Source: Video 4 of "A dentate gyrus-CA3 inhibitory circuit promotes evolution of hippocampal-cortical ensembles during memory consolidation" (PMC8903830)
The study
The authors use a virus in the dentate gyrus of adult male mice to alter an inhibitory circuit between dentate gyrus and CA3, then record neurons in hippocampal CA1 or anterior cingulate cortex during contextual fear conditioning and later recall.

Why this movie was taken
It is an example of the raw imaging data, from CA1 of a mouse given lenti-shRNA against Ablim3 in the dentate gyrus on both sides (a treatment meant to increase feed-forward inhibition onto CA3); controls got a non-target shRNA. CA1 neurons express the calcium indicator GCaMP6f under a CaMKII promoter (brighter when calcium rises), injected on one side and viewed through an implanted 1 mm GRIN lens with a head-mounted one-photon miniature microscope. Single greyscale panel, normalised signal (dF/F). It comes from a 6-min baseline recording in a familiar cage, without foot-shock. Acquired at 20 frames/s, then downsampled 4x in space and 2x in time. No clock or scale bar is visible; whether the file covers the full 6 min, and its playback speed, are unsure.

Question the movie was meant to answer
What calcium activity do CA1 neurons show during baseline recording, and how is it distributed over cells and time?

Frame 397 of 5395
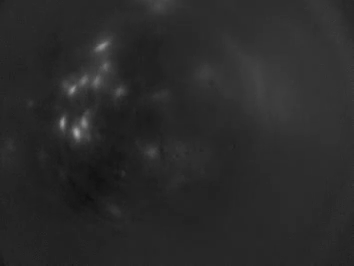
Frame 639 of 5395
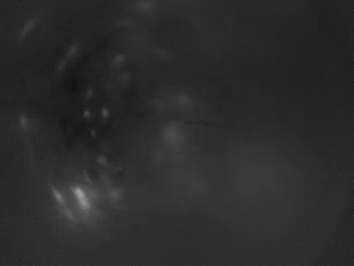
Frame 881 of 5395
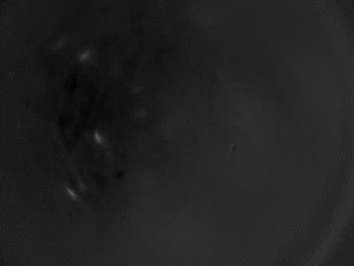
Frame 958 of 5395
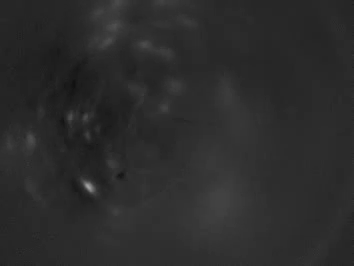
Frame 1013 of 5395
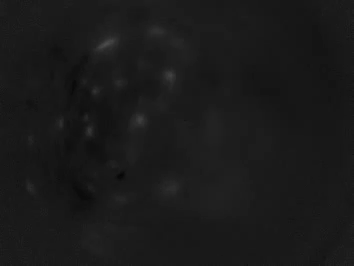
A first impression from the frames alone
Recurring CA1 sets appear in one consistent circular order, as if the mouse were making laps. The matches in the notes define five sets: A (1640, 3160, 4588), B (1747, 3807), C (2017, 5028), D (about 397, 2161, 3952) and E (1063, 2305). Listed by time they run D, E, A, B, C, D, E, A, B, D, A, C, which fits a single loop A-B-C-D-E with some members skipped. Lags vary: B to D takes about 414 frames in one pass and 145 in another. A fixed clock would not vary that much, but a route travelled at variable speed would. The summary also reports that successive cells tend to return in the same order. In other work, place cells give ordered sequences when an animal repeats a path. An internally generated sequence or a repeated behavioural routine could do the same. The few sets were picked after viewing, so chance order and selection bias remain possible.

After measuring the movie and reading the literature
CA1 cell sets recur, but not in laps
In one mouse in a familiar cage, groups of hippocampal cells lit up again and again, and one series of about 46 cells lasting roughly 16 seconds recurred once in much the same order, but the groups did not follow the single repeating loop that was suggested.

The test that would settle this finding, alignment to the mouse's position, cannot be run: no tracking comes with the movie. The test that can be run, circular order, came out against it.

The recurrences themselves are real. Frames named as the same set share cells, and distant frames resemble one another more than independently shifted cells allow (99.9th percentile 0.586 against 0.379). Set C is the weakest, since both its frames also share a bright rim and embossed edges.

The circle does not hold. The reader's twelve events look ordered (p=0.008), but the same templates find fourteen more. With all twenty-six, the best loop reaches p=0.085 and is not the reader's; the reader's own loop gives p=0.028, inflated by the selected events. The seventeen transitions involving a new event give p=0.147, although true laps would have been detected with 0.72 to 1.0 power at up to 30% wrong labels. Eight assemblies found blindly show no reproducible cyclic order.

There is order on a shorter scale. Which cell leads which within about five seconds is weakly but reproducibly kept between the two halves of the movie (r 0.11 and 0.06), and beyond that it is not. One passage, frames about 1441-1684, recurs once at about 2917-3187. Forty-six of 192 ROIs are active in both; 40 of these 46 peak within five sampled frames of the same phase, and the order survives thinning to ROIs more than 20 pixels apart. Scanning all windows gives a best correlation of 0.92, against at most 0.86 in 30 block permutations, and raw pixels agree. If the file lasts six minutes, the run takes about 16 seconds. Against it, a wider window lowers the correlation to 0.53, the third return of set A repeats only a short approach, and the passages part after frame 1711.

None of three other movies shows a clear forward-only long repeat. Short-lag order is present in the control CA1 movie and smaller in both cingulate movies. With one mouse per condition, no claim about treatment or region follows.

By inference, the likeliest cause is place cells firing along a stretch of route taken twice; an internal sequence or behavioural routine is not excluded. The paper analyses paired coactivity, not order. The nearest paper opened, PMC6802184, already recovers ordered CA1 states from activity alone and matches them to position. What is left is one more instance of a known phenomenon; the lap claim should be dropped.

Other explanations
1. One-direction laps (about 6%): fail on 17 transitions involving new events (p=0.147) despite power 0.72-1.0, and in blind assemblies. Not fully excluded: reader's fixed loop p=0.028, rotational mode p=0.06 at long lag, and missed or false template events.
2. Internally generated sequence, or a behavioural routine such as grooming or rearing not tied to place (about 22%): fits the ordered run; cannot be separated from route without behaviour.
3. Motion, focus, splice or compression artefact of the long repeat (about 4%): drift <=0.3 px, not pixel-identical, persists for ROIs >20 px apart. Frame-by-frame motion could not be measured. Set C alone may be partly artefact: both its frames share a bright rim (z 2.0, 1.6) and embossed edges.
4. Chance long repeat found by search (about 3%): observed 0.92 vs null max 0.86 and stripe 0.320 vs 0.231, but only 30 and 15 permutations.
For the circular order itself, selective listing is the likeliest account: 14 of 26 events were omitted.
Calcium kinetics cannot produce a 16 s order (inference); short-lag order persists after latency removal.

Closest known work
Nearest: PMC6802184 (opened): miniscope CA1 in freely behaving mice; ordered network-state transitions recovered from activity alone and checked against position on a linear track. Same: CA1 sequences readable without behaviour. Differs: trained track with known position; here an untrained cage session without tracking. Left as new: only this one instance, 1 long repeat in 1 mouse.
PMC10842170 (opened): GCaMP6f miniscope CA1; modestly recurring coactivity and a population manifold, including home-cage recordings. Same: recurring sets; not a repeated long order.
PMC8936609 (opened): rat 2D foraging; cites direction-dependent CA1 pair lags. Bears on forward-only order; electrophysiology.
PMC8970296 and PMC12933062, PMC5557927: listed, not opened.

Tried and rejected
Reader's list alone (p=0.008) rejected as selected. ICA: no cyclic order. Fixed-slope stripes around the 60 best onset matches: forward slightly above reverse, but reverse dipped below baseline, so decay bias is possible; not used. Gapped alignment: main 13.4 forward vs 3.9 reverse, null max 4.9; Video 2 high both ways and Video 3's only hit is a very unequal gapped path, so a straight-stripe scan was used. Window-pair Spearman with 12 or more shared cells: forward and reverse tails similar in three of four movies, 5 vs 1 in the main one. Per-frame registration failed (12% plausible). Third A passage is not a full repeat. No periodicity in population rate (max autocorrelation 0.14).

